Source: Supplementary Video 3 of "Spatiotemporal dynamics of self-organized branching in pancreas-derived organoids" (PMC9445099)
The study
The authors embed single primary mouse pancreatic ductal adenocarcinoma (PDAC) cells in floating collagen I gels, let them grow into organoids over about 13 days, and use live confocal imaging, staining, RNA sequencing, inhibitors and a mathematical model to study how the structures form.

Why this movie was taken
It is part of the basic description of organoid growth, one of several movies taken at different ages. It shows part of one PDAC organoid in collagen at day 7-8, with no drug mentioned. The main tumour line is from Ptf1a-Cre/+; Kras-G12D/+ mice; the caption does not state the genotype. Left: nuclei stained with SiRDNA (white). Right: bright field of the same field. Both are maximum projections of confocal stacks, so depth is flattened and structures at different depths can overlap. One image every 13 min; the printed clock (hh:mm:ss) runs from 00:00:00 to 23:50:00. Scale bar 100 µm. The paper calls the arms branches and their ends tips.

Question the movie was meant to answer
How do the cells move, and does the organoid's shape change, over about one day at this age?

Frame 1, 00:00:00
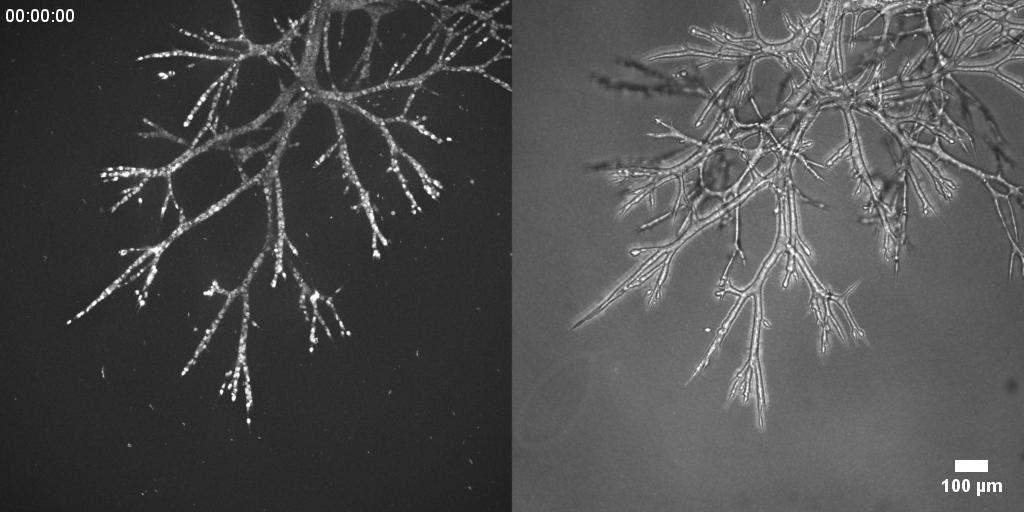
This organoid is a clone of carcinoma cells, presumably descended from one PDAC cell, that has grown for a week into a branched, multicellular epithelium. Its cells divide, hold on to one another and pull on collagen I fibres. In other invading epithelia, cells at the tips lead by traction and matrix remodelling, while division and migration behind them supply the branch. Collagen can also deform permanently, leaving tracks that guide the cells. SiRDNA marks every nucleus, so the movie can test whether cells stream toward the tips, shuffle back and forth or stay put, and whether branches lengthen, split, thicken or retract.

The organoid is now highly ramified and still looks invasive. Near the core, branches are several nuclei wide and densely packed; farther out they taper until nuclei lie almost in single file, and several end in small fans of fine tips, suggesting recent or repeated branching. Cells thus seem to build thin extensions first and fill them later, though one frame cannot show that order. Distal nuclei stain brighter, perhaps because dye reaches thin branches more easily or their chromatin is more compact. No continuous lumen is evident, but projection could hide one, and apparent loops near the core may be overlapping branches rather than fusions.

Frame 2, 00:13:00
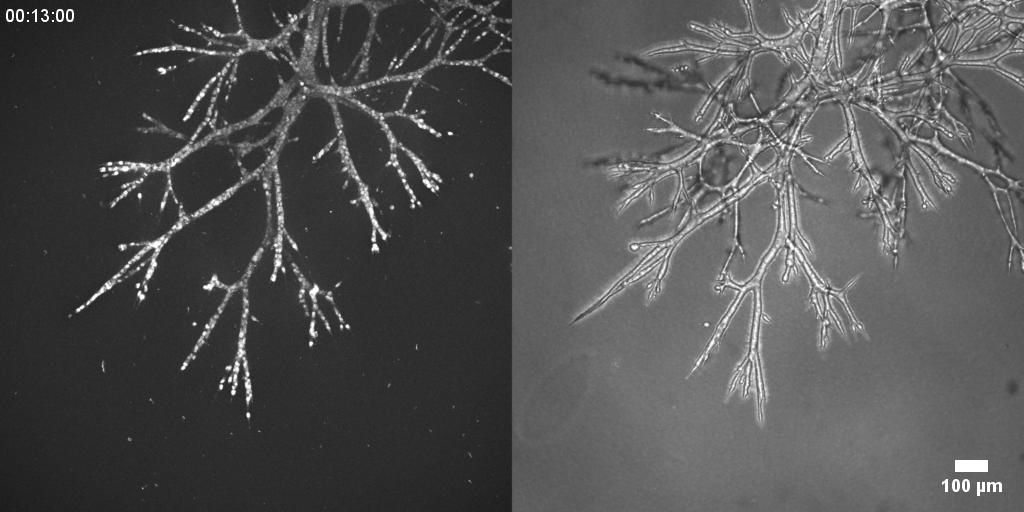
Over these 13 minutes the organoid keeps its architecture. The branches hold their forks and relative spacing, no new tip or split appears, and the nuclei keep much the same order along their branches. The distal branches sit some 15-20 µm closer to the core side of the field, but the forks and the debris scattered in the empty gel move the same way by nearly the same amount, so this is mostly the floating gel drifting rather than tips retracting. Distances within the gel change by well under 1%, so any contraction by cells pulling on the collagen is still too small to judge.

In human mammary organoids, also grown in floating collagen, cells inside a branch move at up to about 1 µm per minute, faster than the tip advances, and reverse direction every couple of hours (PMC8115695, PMC10903482). Movement at that top speed would carry a cell about one nucleus along its branch here, while a tip's advance would be only a few micrometres and hidden. Real streaming or shuffling could therefore be under way, so nuclear movement has to be judged against the branch itself over longer intervals.

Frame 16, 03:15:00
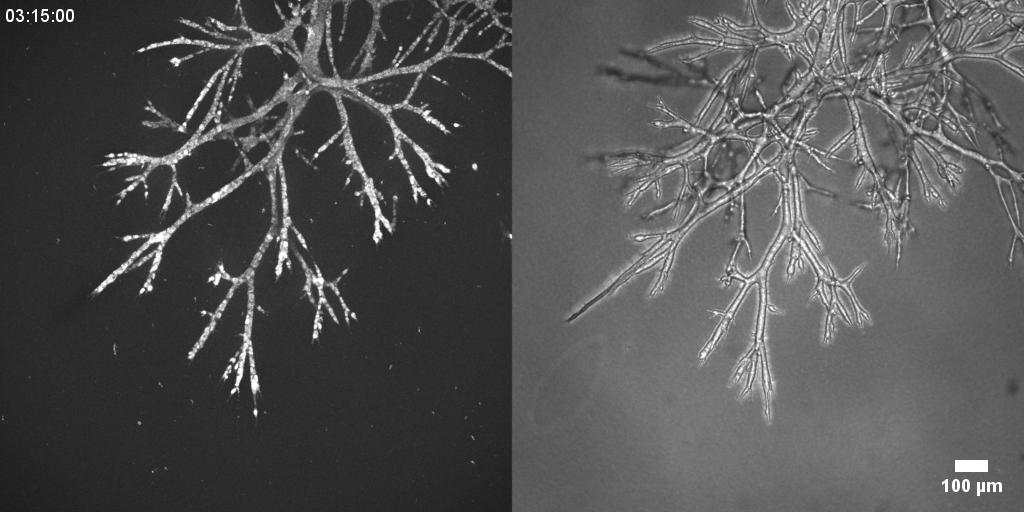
The organoid draws the surrounding collagen inward while its own layout holds. Debris lying beyond the tips, in front and on both flanks, comes roughly 35 µm closer to the core in 3 h, yet distances between forks change by only a few micrometres. The gel thus contracts around a branch network that does not shorten. Cells pulling on collagen would do this, as in mammary organoids (PMC8115695), though general shrinkage of the floating gel is possible. Inside the branch that carries the long outermost arm, nuclei in the middle move toward the core at about 6-7 µm/h while those nearer the fork move outward at a similar speed, so cells travel both ways in one branch and do not simply stream to the tip.

The ends differ. The outermost arm gains about 25 µm in bright field, although its end nuclei leave the imaged depth after about 01:18; the lowest tip gains about 10 µm, near error. The pointed end of the neighbouring lower branch draws back 30-40 µm by about 02:10 and becomes blunt, perhaps because arriving cells jam behind a stalled tip. A rounded cell lying beside that branch puts out protrusions and, by about 02:50, is joined to its side in projection. Nuclei brighten everywhere while debris does not, so the dye is still accumulating, and the fuller look of the fans need not mean more cells.

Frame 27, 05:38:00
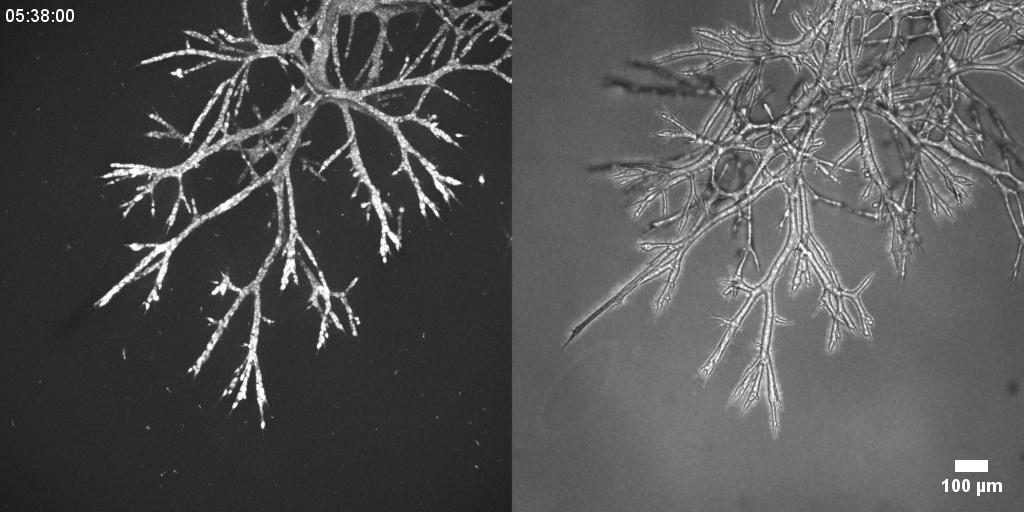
The organoid extends unevenly while it keeps drawing the gel inward. In bright field, the long outermost branch gains roughly 50 µm relative to its fork in 2.4 h, about 20 µm/h, although tilting of this out-of-focus arm could account for part of it. Its leading cells cannot be seen, but nuclei farther back in the arm move outward at about 9-16 µm/h, so cells do follow. One tip on the flank facing open gel gains some 20-25 µm as well. The lowest tip shifts outward, but its fork moves by a similar distance, so it barely advances. Distant debris comes about another 20 µm closer to the core while the forks keep their spacing. In the branch behind the outermost arm, nuclei in the middle still move toward the core, so cells in one connected structure head in opposite directions.

New outgrowth also begins along the sides. The stubby cluster sends out several thin spikes and nuclei enter some of them, the nub on the shaft of the lowest branch lengthens into a short side shoot, and the joined cell on the neighbouring lower branch now forms a spike. The blunt end of that neighbouring branch puts out two short points, probably separate protrusions of its tip cells. No established fork is lost.

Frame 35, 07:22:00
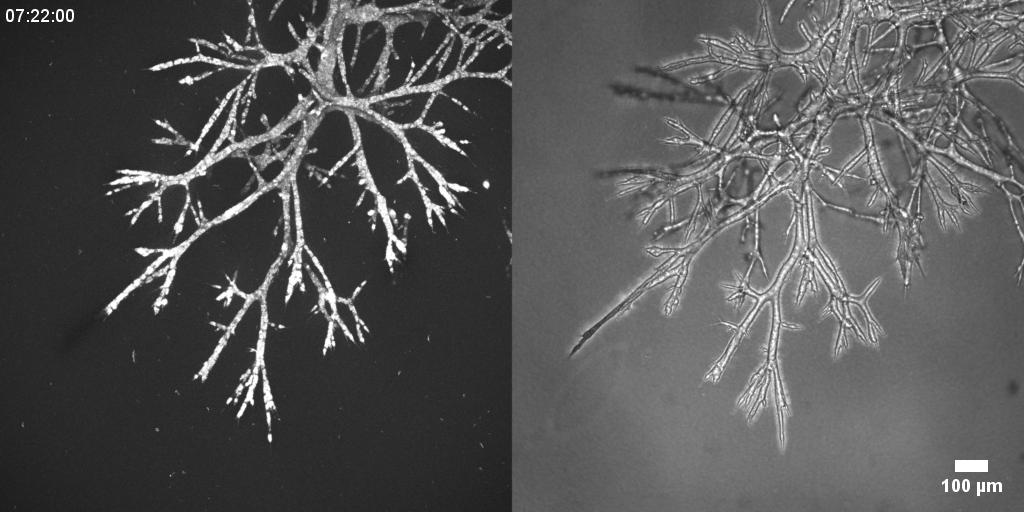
The organoid now invades at several separate ends while still drawing the gel toward it. The lowest branch's leading tip gains roughly 20 µm relative to its fork in 1.7 h, and a nucleus sits near the new end, so a cell body has advanced and not just a protrusion. Nuclei behind it also move outward, at up to about 12 µm/h. Neighbouring tips in the same fan gain less. A tip on the flank facing open gel gains about as much as the lowest one, and the out-of-focus outermost branch gains about 10-15 µm, slower than before. Different tips therefore set their own pace, probably through traction or local collagen, though neither is visible. Debris beyond the tips comes another 15-20 µm closer to the core.

Side outgrowth becomes cellular. The side shoot on the lowest shaft lengthens by about 15 µm with nuclei in file, and elongated nuclei now lie well out in the spikes of the stubby cluster, which turns into a star of short side branches. In the branch behind the outermost arm, the coreward movement of nuclei has stopped and most that move now go outward. Rounded, bright nuclei stand out on side buds of the branch toward the opposite flank. They could be dividing cells, or cells newly in the imaged depth.

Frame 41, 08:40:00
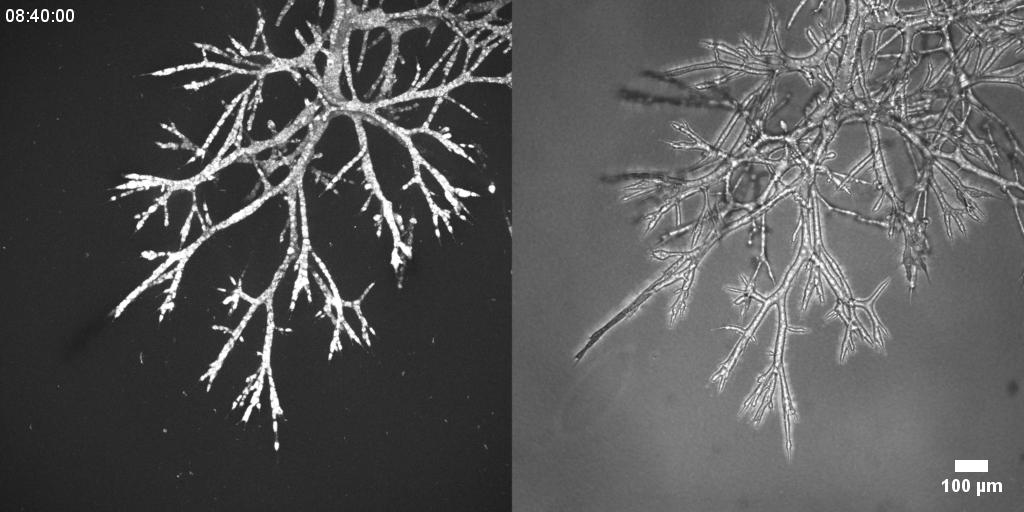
The organoid's outward invasion slows: its cells keep moving inside the branches, but no end lengthens much. The lowest tip, its fork and a bright nucleus detached from the branches all shift by roughly 20-25 µm in nearly the same direction, so the gel carries them together. Relative to its fork, the lowest tip gains about 10 µm, near error, and stands still toward the end of the interval. Nuclei farther back in its arm still move outward at about 8-10 µm/h, so followers keep arriving while the leader halts. The long outermost branch gains only about 10 µm. This supports invasion in bouts, perhaps because leading cells must rebuild adhesions or remodel collagen before advancing again. The pull on the gel does not pause: distant debris comes another 10-15 µm closer to the core.

On the neighbouring lower branch, the two short points at the blunt end fill with nuclei and become two small prongs, possibly the start of tip splitting if both persist. The spikes of the stubby cluster and the side shoot on the lowest shaft keep their nuclei but hardly lengthen. The rounded nuclei on side buds persist for these 78 minutes, which makes mitosis a less likely explanation for them; they may be cells lodged in short buds.

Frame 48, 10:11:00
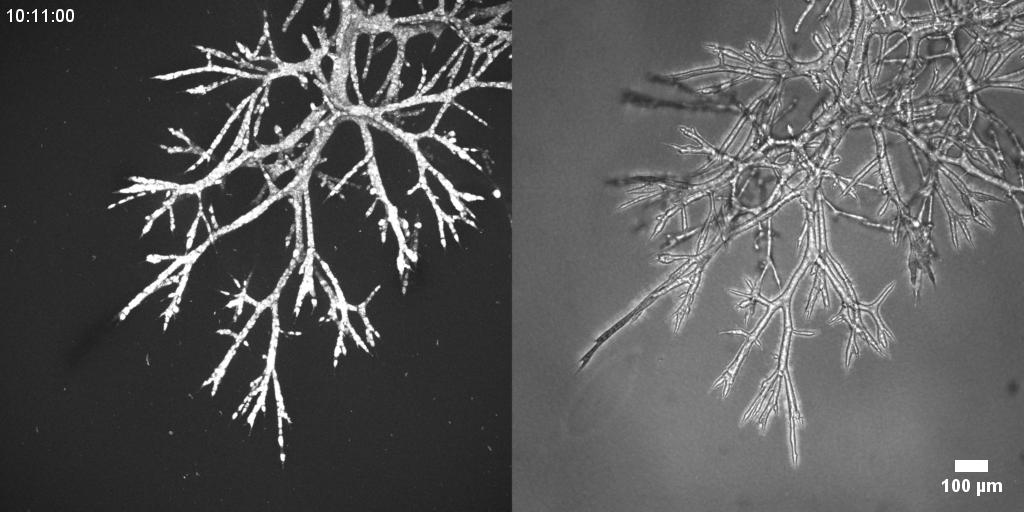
The organoid speeds up again at several ends. The lowest branch gains roughly 25-30 µm relative to its fork in 1.5 h, and bright field shows a similar advance, so the cell body moves with its protrusion. The leader is the tip that advanced and then stalled earlier, which supports invasion in bouts and suggests that a stall need not end a tip's lead. Several nuclei now line up behind the end nucleus where there was a wider gap, and along the outer arm nuclei move outward at about 13-17 µm/h. Followers thus enter the path the leader opened, though division or depth changes could also add nuclei. Neighbouring tips in the same fan gain less, so the cue or advantage is probably local, such as better traction or aligned collagen.

A tip on the flank facing open gel gains about as much as the lowest one, and the out-of-focus outermost branch adds about 15 µm. The side shoot on the lowest shaft lengthens by about 15 µm, its nuclei in file, so a new lateral branch is growing toward the next fan. The two small prongs on the adjacent branch persist but barely lengthen, leaving tip splitting possible but unproven. The stubby cluster's spikes, now nucleated, creep outward. Debris beyond the tips is still drawn inward, but by less than 10 µm.

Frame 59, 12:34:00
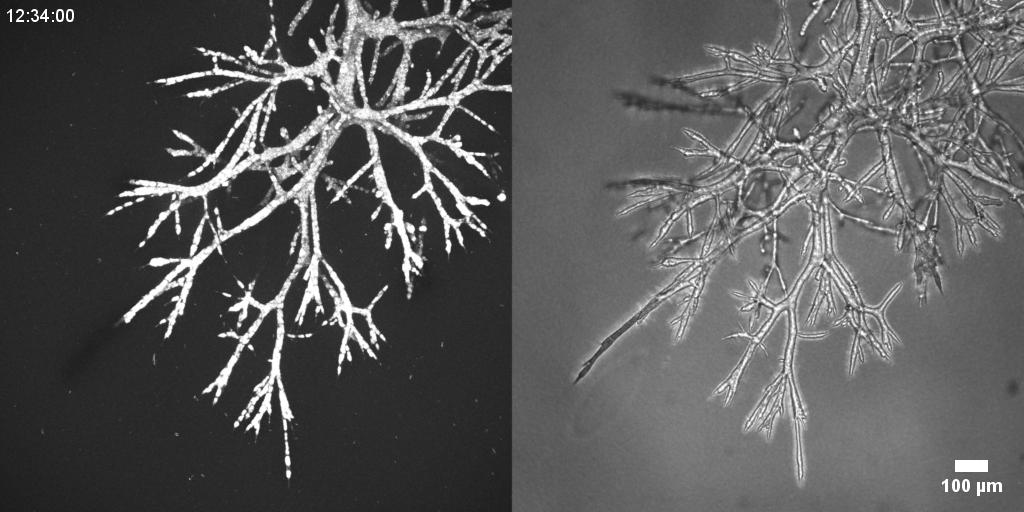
The organoid now invades at several sites at once. Relative to its fork, the lowest branch lengthens by roughly 35 µm in 2.4 h, steadily and without another stall. Its nuclei form a longer single file behind the leading one, within a straight arm also seen in bright field, and those in the outer half move outward at about 15 µm/h, as fast as the tip. The trailing cells therefore keep up, so this is collective extension and not just a stretched protrusion. The cells probably hold on to one another while the leader pulls on or remodels collagen ahead, though neither forces nor fibres are visible. The long outermost branch gains about 30-35 µm, with the same caution about tilt, and nuclei in its arm also stream outward. Two tips on the flank facing open gel gain some 20-35 µm.

The side shoot on the lowest shaft lengthens by about 20 µm, with its nuclei in single file and a smooth outline in bright field, so lateral branching adds to the growth at the ends. Both small prongs persist and each gains about 15 µm. The spikes of the stubby cluster have become a star of thin, nucleated side branches, the longest near 80 µm, but they grow at only about 4 µm/h. The inward drift of distant debris has almost stopped, so the pull on the gel and the resistance to it are now close to balanced.

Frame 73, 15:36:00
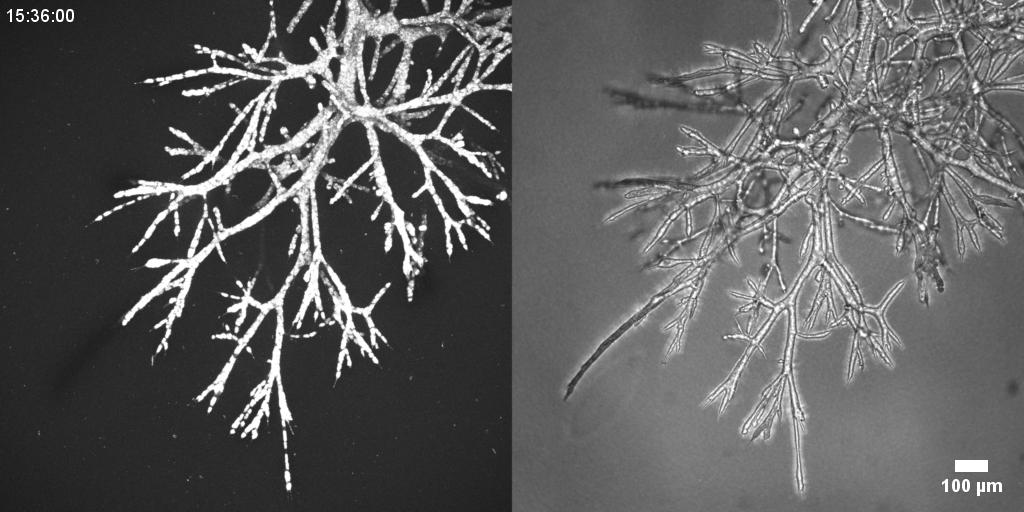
The organoid now invades along much of its distal front, and the gel around it begins to move back outward. The main forks barely shift over these 3 h, so tip movement is easier to attribute to the cells. Debris beyond the tips, drawn inward until now, moves about 10 µm away from the core. Several tips on the flank facing open gel gain roughly 25-40 µm, and a short tip of the lowest fan about 20 µm. Tip cells that seemed stalled can evidently move again. Nuclei in the distal branches now move almost entirely outward, with very few going toward the core. In mammary organoids, too, outward cell migration goes with relaxation of the gel, and coreward migration with pulling on it (PMC8115695).

The earlier leaders diverge. The lowest branch slows to about 10 µm/h, its nuclei still in single file behind the leader. The out-of-focus outermost branch gains roughly 55 µm, with the same tilt caveat. On the neighbouring lower branch, both prongs gain about 30 µm, which strengthens the case for tip splitting. The side shoot on the lowest shaft adds about 10 µm and closes on a shoot coming from the next fan. The star's side branches gain little, and a side bud on the branch toward the open flank remains a rounded swelling. Migration visibly supplies cells to the new length; any share from division cannot be separated.

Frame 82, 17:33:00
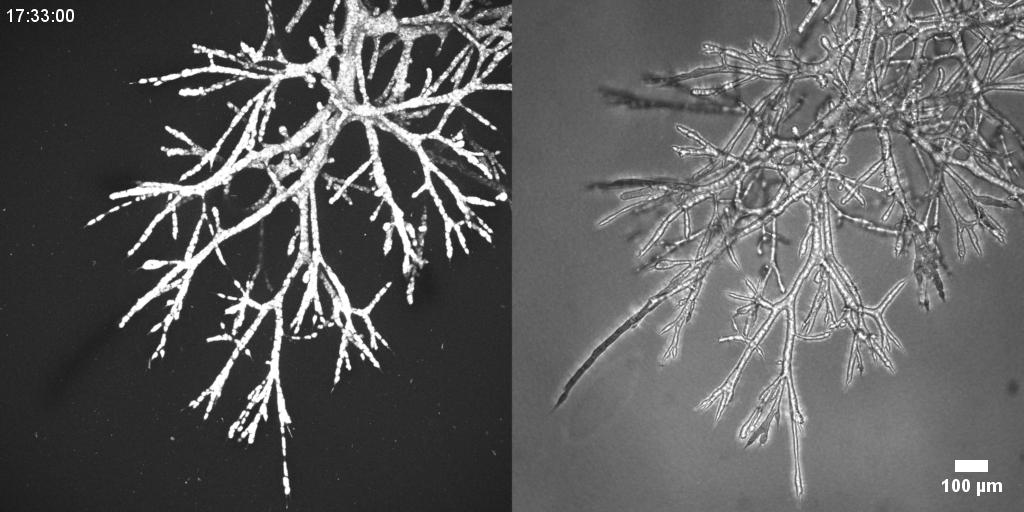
The organoid keeps extending at its distal ends, but its longest-lived in-focus leader has nearly stalled again. The lowest tip gains only about 5-10 µm relative to its fork in nearly 2 h, within error. The nuclei behind it keep moving outward at about 4-8 µm/h, faster than the leader, so the file closes up slightly without bunching into a thicker cord, and the new arm survives the pause. Meanwhile both prongs of the neighbouring lower branch move outward by roughly 20 µm from a nearly stationary fork, with nuclei near both ends. This is now good evidence of tip splitting, probably with cells at each end gaining separate traction on collagen.

Tips facing open gel add about 10-20 µm, and the out-of-focus outermost branch gains roughly 40 µm, with the same tilt caveat. The rounded side bud and the star of side branches lengthen only slowly, so neighbouring ends still behave independently. The side shoot from the lowest shaft now meets a shoot of the next fan: a string of nuclei spans the gap and the two outlines run together in bright field. The two branches may have joined, but projection leaves open whether they merely overlap. Debris in the gel moves about another 10 µm away from the core, while nuclei in the distal branches keep moving almost only outward.

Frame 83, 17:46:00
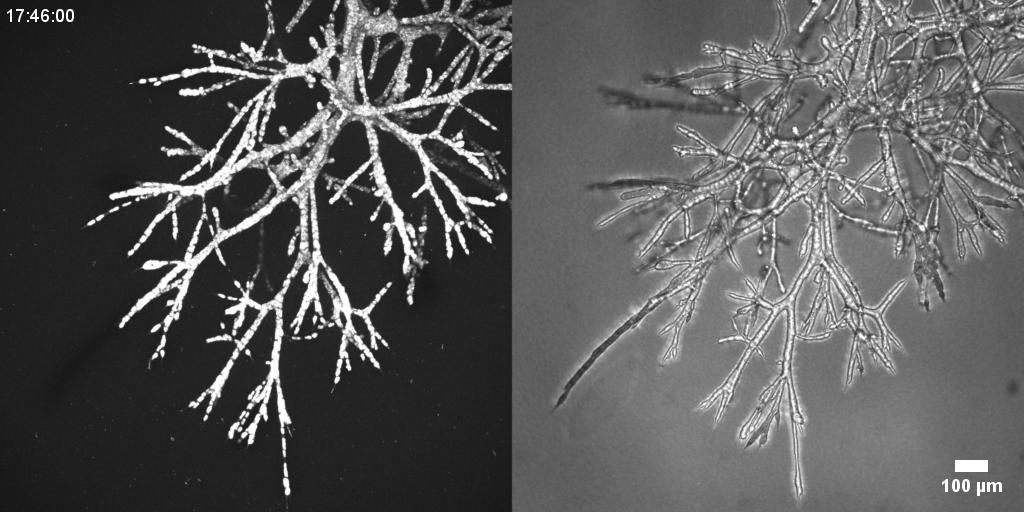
The organoid does not visibly change its shape in these 13 minutes: forks, side buds and both prongs of the split tip hold their places, and nuclei keep essentially the same order along the thin branches. The lowest tip remains stalled with its single file of nuclei intact. The out-of-focus outermost branch does not measurably lengthen either, but at its recent pace of about 20 µm/h it would gain only around 5 µm, so this does not show that it has stopped.

The proximal branches look dimmer and grainier, but the empty gel and the debris darken in the same step, so this is a change in acquisition or display and not loss of cells or dye. Their separate nuclei are now easier to make out, packed several across with no obvious continuous lumen, in contrast to the near single files at the tips. This fits thick, multicellular trunks leading into thin invading ends.

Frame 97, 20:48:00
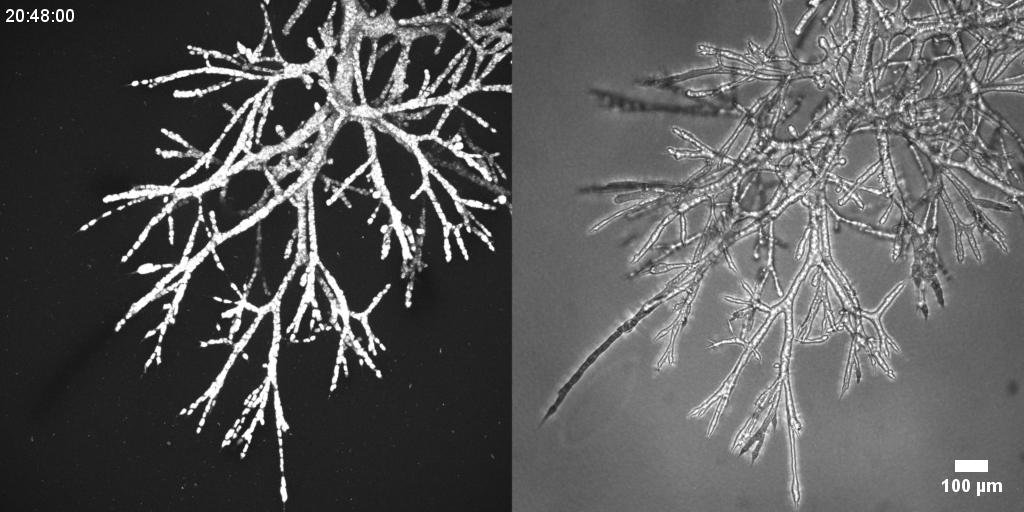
The organoid keeps invading at its distal front while its trunks and main forks shift only slightly. On the neighbouring lower branch, the two prongs gain roughly 30 and 35-40 µm over 3 h, both with nuclei near their ends, so this tip split is holding. A short tip of the lowest fan gains about 20-25 µm, and tips facing open gel just under 20 µm. The former in-focus leader only creeps, gaining about 10 µm (3 µm/h), while nuclei along its file still move outward at up to 9 µm/h. Its followers thus keep arriving behind a slow tip, as happens in mammary organoid branches, where stalk cells outpace the invading tip (PMC10903482).

The out-of-focus outermost branch lengthens by roughly 50 µm, which suggests the lack of gain in the last 13 minutes was too brief to mean a stall. Nuclei in every branch that can be followed move outward, almost none coreward, and distant debris moves a further 10-15 µm from the core. The gel therefore goes on relaxing, or is pushed, while cells flow to the ends. The star's side branches gain about 5 µm and the rounded side bud about 10 µm; a small gap free of nuclei shows in the bud early in this interval, which could be a tiny cavity or just space between cells. Cells in neighbouring ends differ in pace, probably through local traction or collagen resistance. Forward migration supplies cells to the new length; the share from division remains unresolved.

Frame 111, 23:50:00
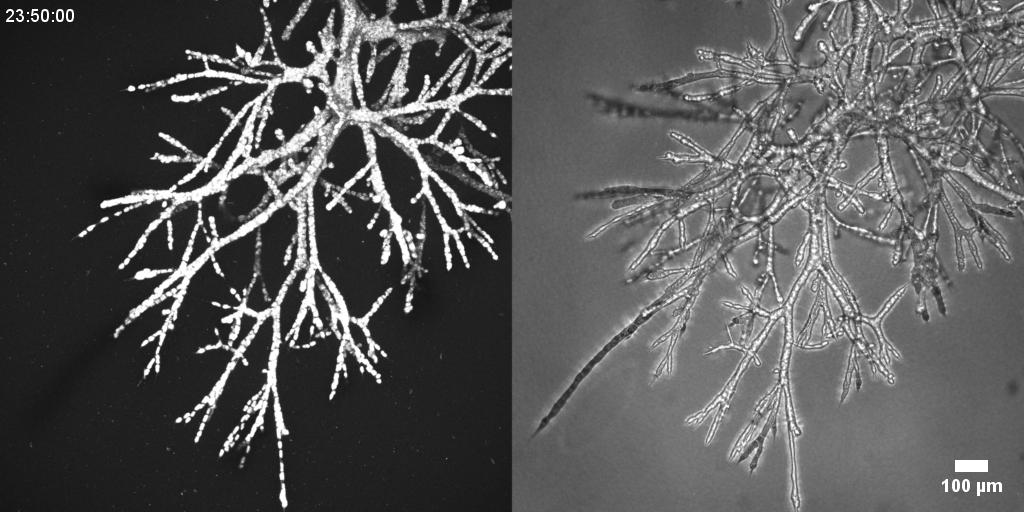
The organoid ends the day still invading, but more slowly: it lengthens at selected tips while trunks and forks move only about 10 µm outward with the gel. Both prongs of the split tip gain roughly 15 µm in 3 h with nuclei near their ends, and a short tip of the lowest fan gains about 10-15 µm. The lowest branch's end nucleus creeps on by about 10 µm until it reaches the edge of the field near 23:24, so its further advance cannot be judged; its single file of nuclei persists. The out-of-focus outermost branch adds perhaps 40 µm, with the same tilt caveat. Movement inside the branches slows too: nuclei mostly still head outward, but at only about 1-4 µm/h except midway along the lowest arm. The star's side branches and the rounded side bud stay much shorter than the leading arms.

Over the day, then, this organoid's shape changes by intermittent tip extension, side shoots and at least one split, with no lasting retraction. Cells first moved both ways within branches while the gel was drawn in by about 100 µm, and later moved almost only outward while the gel partly returned. Cells probably advance where local traction and collagen allow, while contact with followers keeps the files connected. Divisions remain unresolved.

